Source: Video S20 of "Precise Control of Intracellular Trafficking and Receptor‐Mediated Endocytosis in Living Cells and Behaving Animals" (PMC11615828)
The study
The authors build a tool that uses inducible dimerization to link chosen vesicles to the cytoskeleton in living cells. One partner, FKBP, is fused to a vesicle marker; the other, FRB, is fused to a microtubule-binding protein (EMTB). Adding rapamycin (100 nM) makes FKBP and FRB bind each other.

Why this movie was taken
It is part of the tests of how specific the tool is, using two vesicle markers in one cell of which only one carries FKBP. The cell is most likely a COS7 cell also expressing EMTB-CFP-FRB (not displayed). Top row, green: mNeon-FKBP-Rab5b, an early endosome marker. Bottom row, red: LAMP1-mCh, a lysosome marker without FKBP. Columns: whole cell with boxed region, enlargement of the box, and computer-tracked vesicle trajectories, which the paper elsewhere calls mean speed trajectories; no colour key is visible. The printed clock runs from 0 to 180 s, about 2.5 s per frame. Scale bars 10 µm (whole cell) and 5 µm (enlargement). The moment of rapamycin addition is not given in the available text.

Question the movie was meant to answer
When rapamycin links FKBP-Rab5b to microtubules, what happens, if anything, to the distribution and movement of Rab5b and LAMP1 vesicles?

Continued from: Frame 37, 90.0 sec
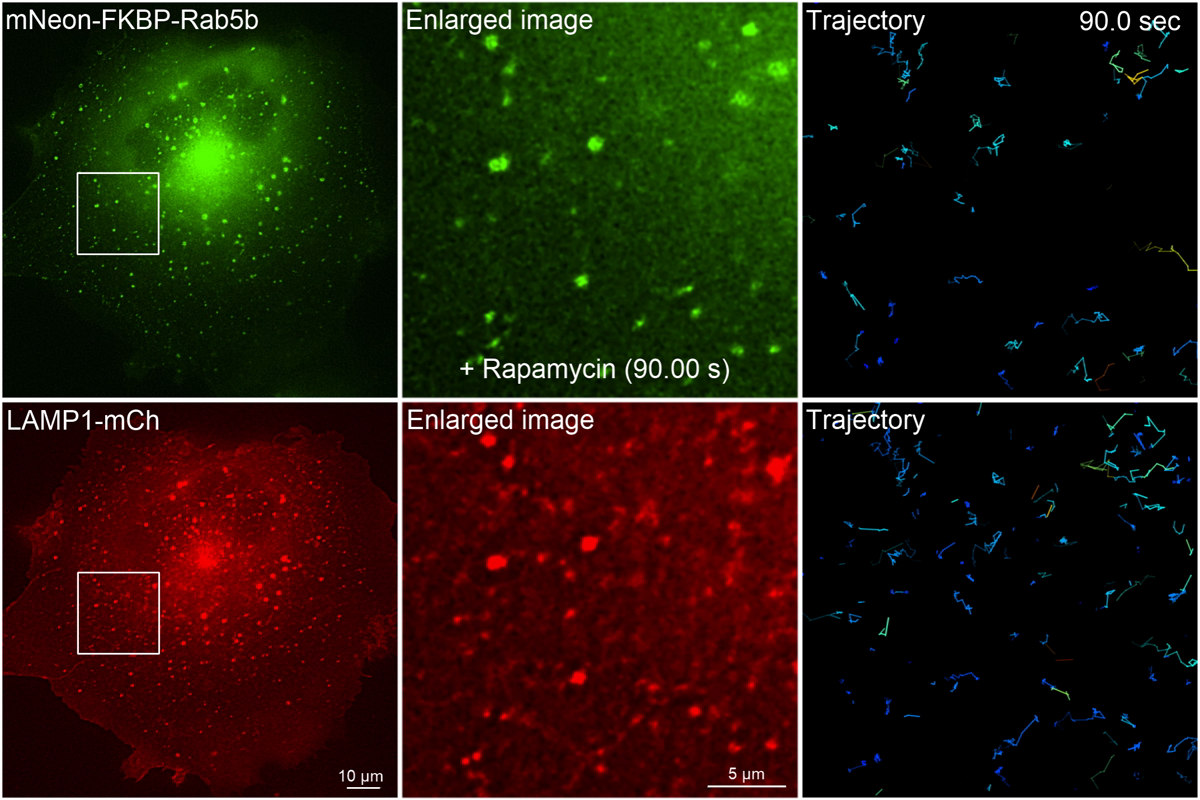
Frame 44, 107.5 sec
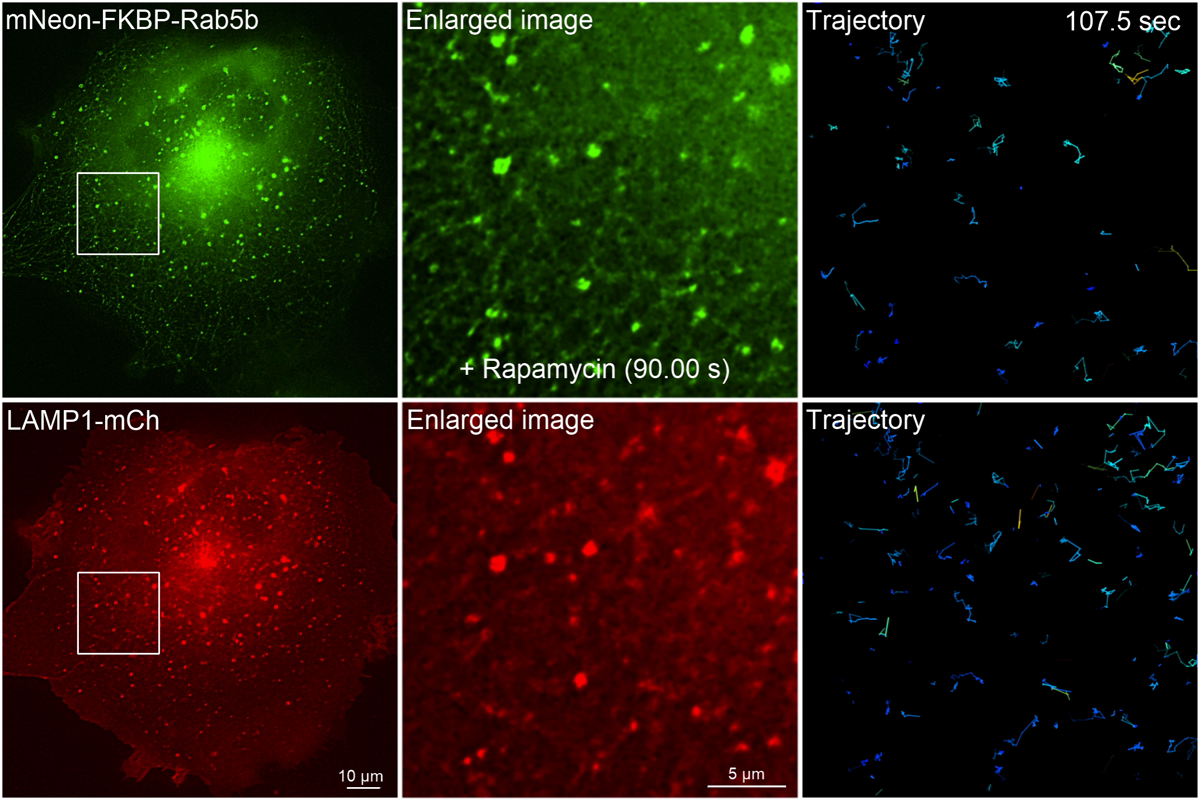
Rapamycin has now begun linking FKBP-Rab5b to EMTB-FRB. Fine, beaded Rab5b filaments resembling microtubules are faint by 100 s, then clear in the enlargement and outer cytoplasm by 107.5 s. The gaps between them darken as they sharpen, so much of this signal is probably cytosolic Rab5b binding the lattice, with small endosomes perhaps among the beads. LAMP1, without FKBP, forms no such network, which supports selective recruitment.

Rab5b endosomes stall as this happens, without being redistributed. Frame-to-frame movement falls from about 92.5-100 s, around when the first filaments become visible. Over these 17.5 s the followed Rab5b bodies typically stray about 0.4 µm and none more than 1 µm, whereas roughly 30% did at baseline. Tethering predicts this, and the drop across many vesicles at once is hard to explain by ordinary pauses.

LAMP1 slows too, to about half its baseline step by 102.5-107.5 s, with many of its bodies on the stalled Rab5b carriers. A couple of fresh, straight LAMP1 tracks date from 92.5-100 s, and a few Rab5b tracks lengthen by about a micrometre, so arrest is not yet complete.

The endosomes regain brightness by 92.5 s, before filaments appear, supporting a brief imaging disturbance at 90 s.

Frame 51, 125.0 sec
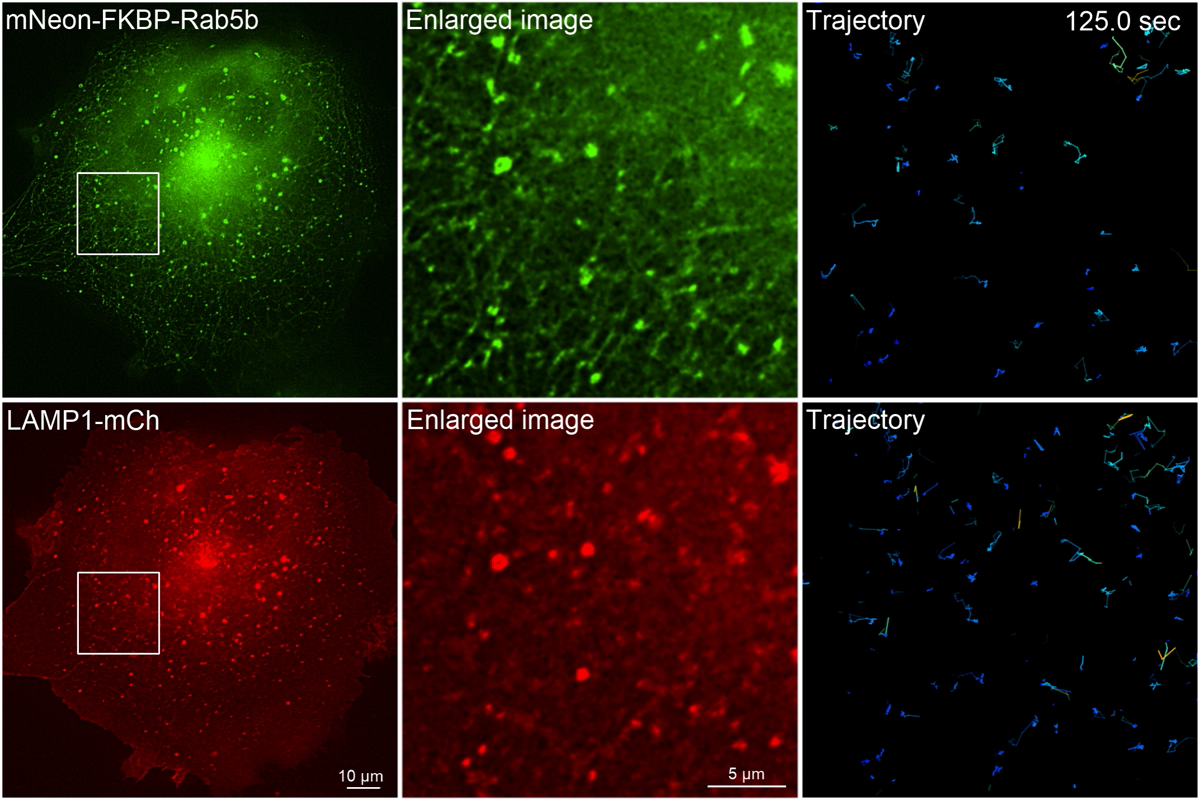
Rapamycin keeps recruiting FKBP-Rab5b onto EMTB-decorated microtubules. The filaments grow brighter and more continuous over these 17.5 s, now forming a crossing network through the outer cytoplasm with small Rab5b bodies beaded along it. The gradual strengthening, while the filaments largely keep their places, fits progressive binding from the cytosol to a fairly stable lattice. LAMP1 still forms no matching network, so recruitment remains selective for the FKBP-tagged protein.

The larger endosomes are not drawn into lines; they stay where they were. The docked cluster and its neighbours move about half a micrometre at most, and LAMP1 on these shared carriers stays with them. Such widespread stillness, without the multi-micrometre runs seen at baseline, strengthens the case for tethering. Some vesicles still change outline, perhaps pivoting on their attachments.

LAMP1 is now about as still as Rab5b: its followed bodies typically stray 0.2-0.25 µm, and fewer than one in ten exceeds 1 µm, against about a third before rapamycin. Shared membranes explain much of this. The few LAMP1 bodies with little Rab5b also move little, but several were slow beforehand. Its track display still gains a few long lines, including an angular one by 122.5-125 s, so some carriers may still run, although the tracker may be linking neighbouring faint spots.

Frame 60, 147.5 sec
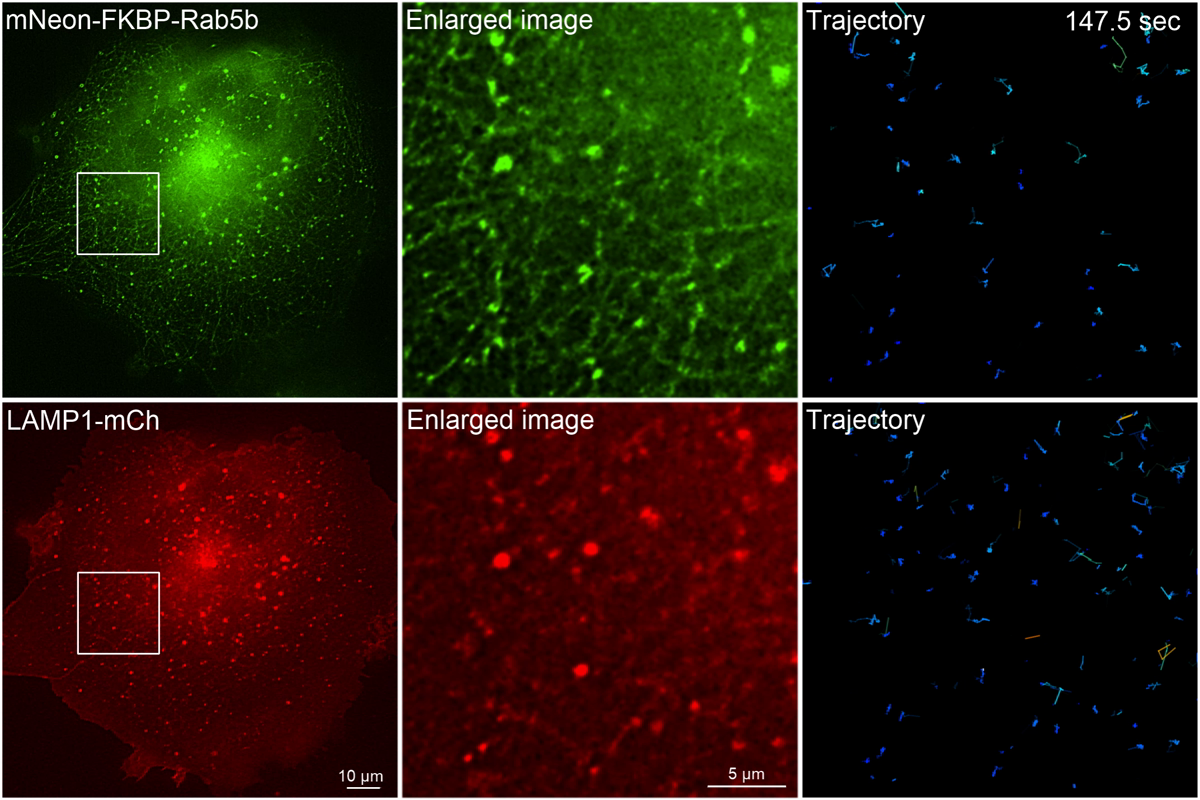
The tether now appears to hold: FKBP-Rab5b remains on the EMTB-decorated microtubules, and the filaments gain only slightly in continuity after their rapid appearance between 100 and 125 s. Binding is probably nearing a plateau, as accessible cytosolic Rab5b or free FRB sites run down, although bleaching could mask slower recruitment.

The larger Rab5b endosomes stay within about half a micrometre of their positions for 22.5 s, and LAMP1 on shared carriers stays with them. On one shared vesicle, which was evenly filled with Rab5b before rapamycin, Rab5b now forms a V that overlaps the still round LAMP1 body. Its coat has probably gathered into patches, perhaps where it meets microtubules, although filaments crossing over it could look similar. Rab5b tracks become mostly short and compact, and the surviving long ones largely date from before this interval. This sustained stillness supports anchoring over an ordinary pause.

LAMP1 gains an occasional straight track, including one of about 1 µm by 130 s, but its followed bodies are as still as the Rab5b ones. Its faint streaks do not match the dense Rab5b network, and at least one was present before rapamycin, so they are more likely tubules than bleed-through from Rab5b filaments. Selective recruitment therefore does not mean selective arrest: hybrid carriers stop too.

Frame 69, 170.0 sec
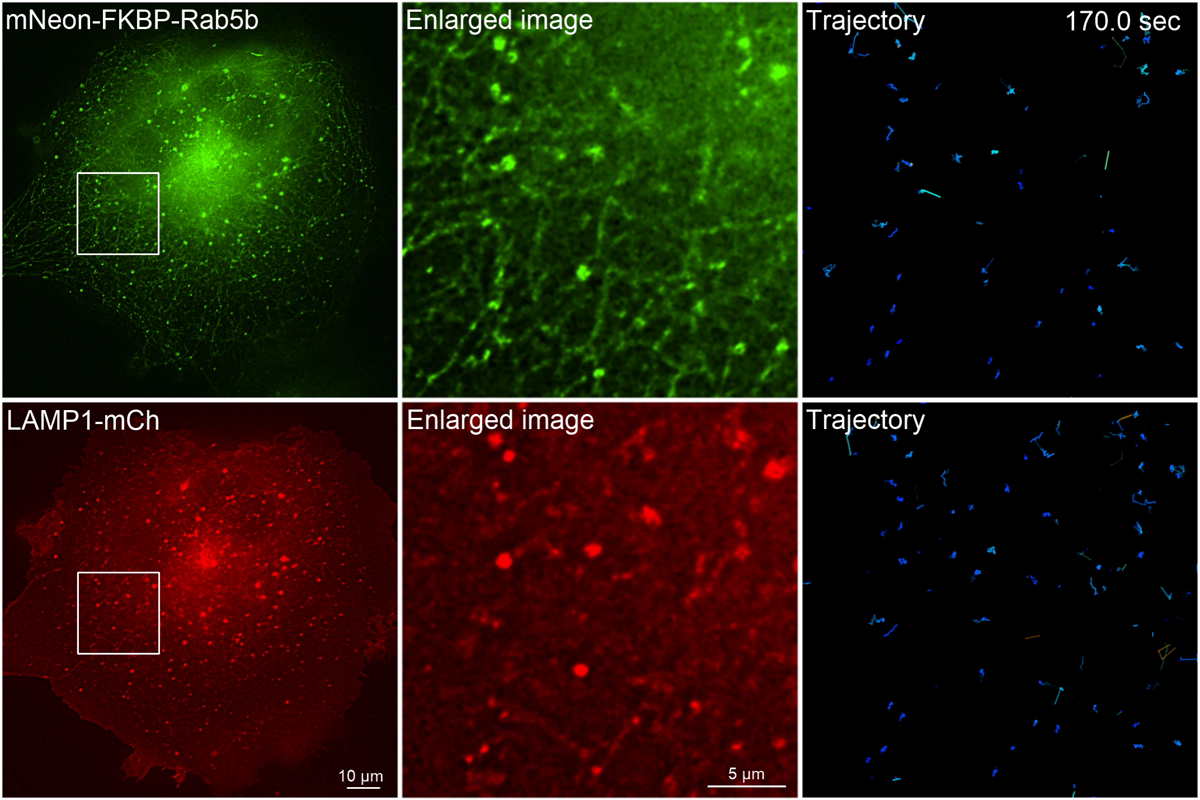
The tether still holds the larger carriers, and FKBP-Rab5b on microtubules has stopped increasing. Individual filaments shift and change contrast, including one long filament through the middle of the enlargement that looks more continuous by 170 s, but the network as a whole is no stronger than at 147.5 s. Recruitment has therefore probably reached its plateau, with local changes from microtubule sway or small changes of focus.

The large Rab5b endosomes stay within about half a micrometre of their places, with LAMP1 still on the shared ones. The V-shaped Rab5b body closes into a compact ring by about 160 s, then looks rounder by 170 s. It overlaps the round LAMP1 vesicle, so Rab5b probably occupies patches on that membrane or a docked endosome has wrapped around it.

Two new straight Rab5b tracks of about 1 µm appear, by 160 and 170 s. The later one lies along a filament, so it may be residual transport or the tracker linking beads. LAMP1 gains few long tracks, and its followed bodies remain as still as the Rab5b ones, as expected if many of its carriers share Rab5b, so LAMP1 movement is not a clean untethered control.

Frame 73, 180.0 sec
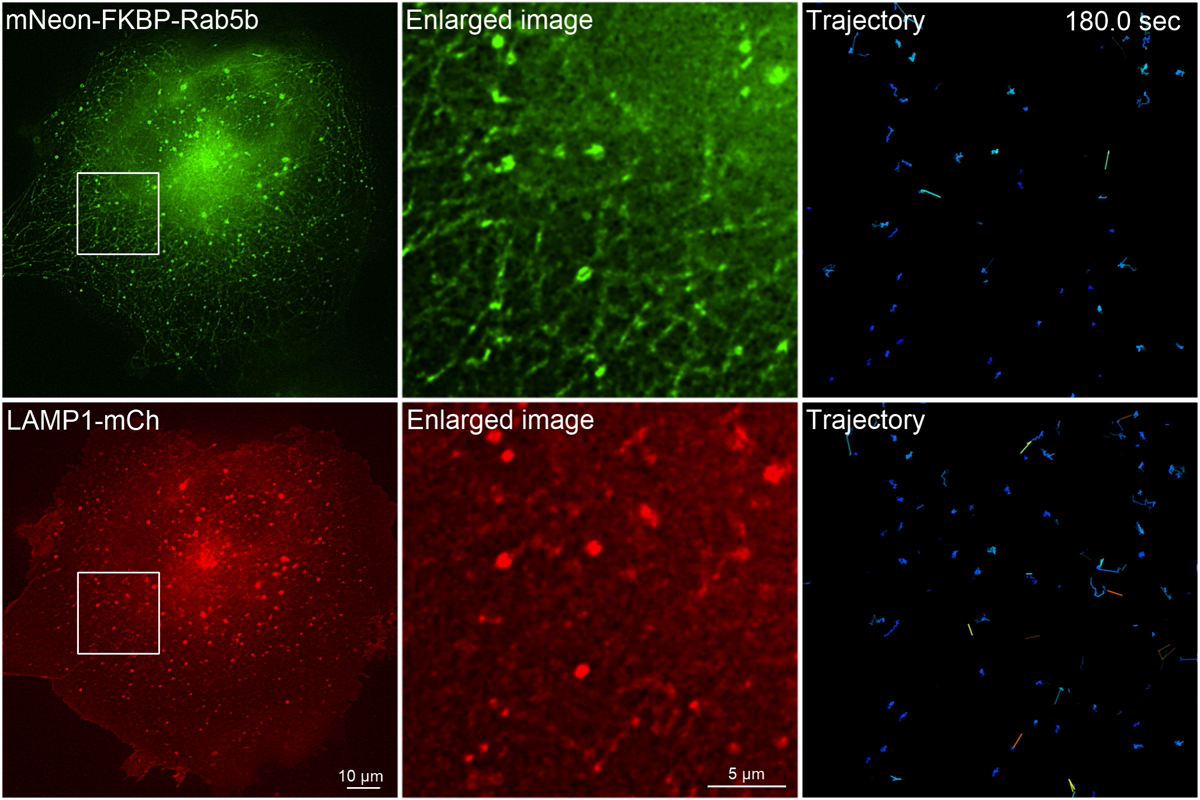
The tether holds to the end. FKBP-Rab5b stays on the microtubule network at a steady level, and the larger endosomes keep their places to within about half a micrometre. LAMP1 on shared carriers stays with them. One Rab5b body opens into an oval ring around a filled LAMP1 spot, which suggests Rab5b on the limiting membrane of a hybrid organelle.

The LAMP1 display gains about five new straight tracks of roughly 1 µm, mostly from 177.5 s, while Rab5b gains none. Most of these lines appear whole within one frame interval among faint LAMP1 spots, so they may be brief runs of small carriers with little Rab5b or tracker links between neighbours. The LAMP1 bodies that can be followed stay put: they typically stray about 0.25 µm, and only about 3% exceed 1 µm, much like Rab5b.

Overall, rapamycin coincides with Rab5b lining microtubules and its carriers stalling, without large-scale redistribution. LAMP1 forms no such network, so recruitment is selective, but its movement falls almost as far as that of Rab5b, mostly because the two markers share carriers. Arrest is thus not confined to the tagged marker.

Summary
Before rapamycin, Rab5b endosomes, many also carrying LAMP1, alternated jiggling and pauses with short runs at about 0.5-0.6 µm/s. Most clear runs went toward the cell centre, probably driven by dynein, and one small carrier ran outward by 80 s. Three double-positive vesicles gathered between 25 and 32.5 s and then turned as one unit.

The caption marks rapamycin at 90 s. Movement began to fall by about 92.5-100 s in both channels. Rab5b filaments resembling microtubules were faint by 100 s, clear by 107.5 s and a crossing network by 125 s, with little net gain after about 130 s. Rapamycin probably bridged soluble FKBP-Rab5b, and perhaps small endosomes, to EMTB-FRB on the lattice. The larger endosomes stayed within about half a micrometre of their places, as expected if many bridges to a non-motor protein resist motor pulling. LAMP1 formed no comparable network but stalled along with the shared carriers.

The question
Largely answered. Rab5b spreads along microtubules, and its vesicles stall where they are rather than relocating: their mean step falls from about 0.23 to 0.08 µm per 2.5 s, and the share straying more than 1 µm in 17.5 s falls from about 30% to a few percent. LAMP1's distribution barely changes, so recruitment to microtubules is selective for the FKBP-tagged protein.

Arrest is not confined to Rab5b. LAMP1's mean step falls almost as much, from about 0.24 to 0.09 µm. Bodies with strong Rab5b, about three quarters of the brighter LAMP1 bodies, slow most clearly, from 0.6-0.8 to about 0.2 µm in 17.5 s. Bodies with little Rab5b also end near 0.3 µm, but they are few and were often slow beforehand. Shared membranes are the simplest reason, so LAMP1 here is not a clean untethered control. The few late straight LAMP1 tracks may be real runs or tracker links.

This movie shows one cell without its own control. In the same study's control movies, motion does not collapse when LAMP1-FKBP or TGN38-FKBP cells receive DMSO, or when TGN38 without FKBP receives rapamycin. That argues against drug addition or imaging alone as the cause. In a companion movie pairing FKBP-Rab5b with Rab7a, both markers also stall.

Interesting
1. The brightest perinuclear Rab5b falls by about 15% between 87.5 and 180 s, against about 2% in the 90 s before rapamycin, and the gaps between peripheral filaments darken while the filaments gain signal. Rapamycin may draw down soluble Rab5b and so disturb Rab5 cycling. Moderately sure; the brightest pixels are near saturation, and some may be vesicle signal. Test with vehicle-treated cells, FRAP and GTP- or GDP-locked Rab5b.

2. Many large bodies carry both markers. On one that was evenly filled with Rab5b at baseline, Rab5b becomes patchy after rapamycin and forms a ring around filled LAMP1 by 180 s. These may be hybrid endosomes caught in Rab5-to-Rab7 conversion, or a product of overexpression, with Rab5b perhaps gathering at microtubule contacts. Fairly sure the markers share carriers, less sure of one membrane. Test with endogenous Rab5, Rab7 and LAMP1 staining, super-resolution and correlative electron microscopy.

3. The three-vesicle cluster swivels and changes between lobed and compact outlines from 35 to 90 s without clear fusion, suggesting prolonged docking. Fairly sure they are linked, unsure about fusion. Test with luminal content mixing and EEA1 or SNARE depletion, with and without rapamycin, to ask whether anchoring limits fusion.

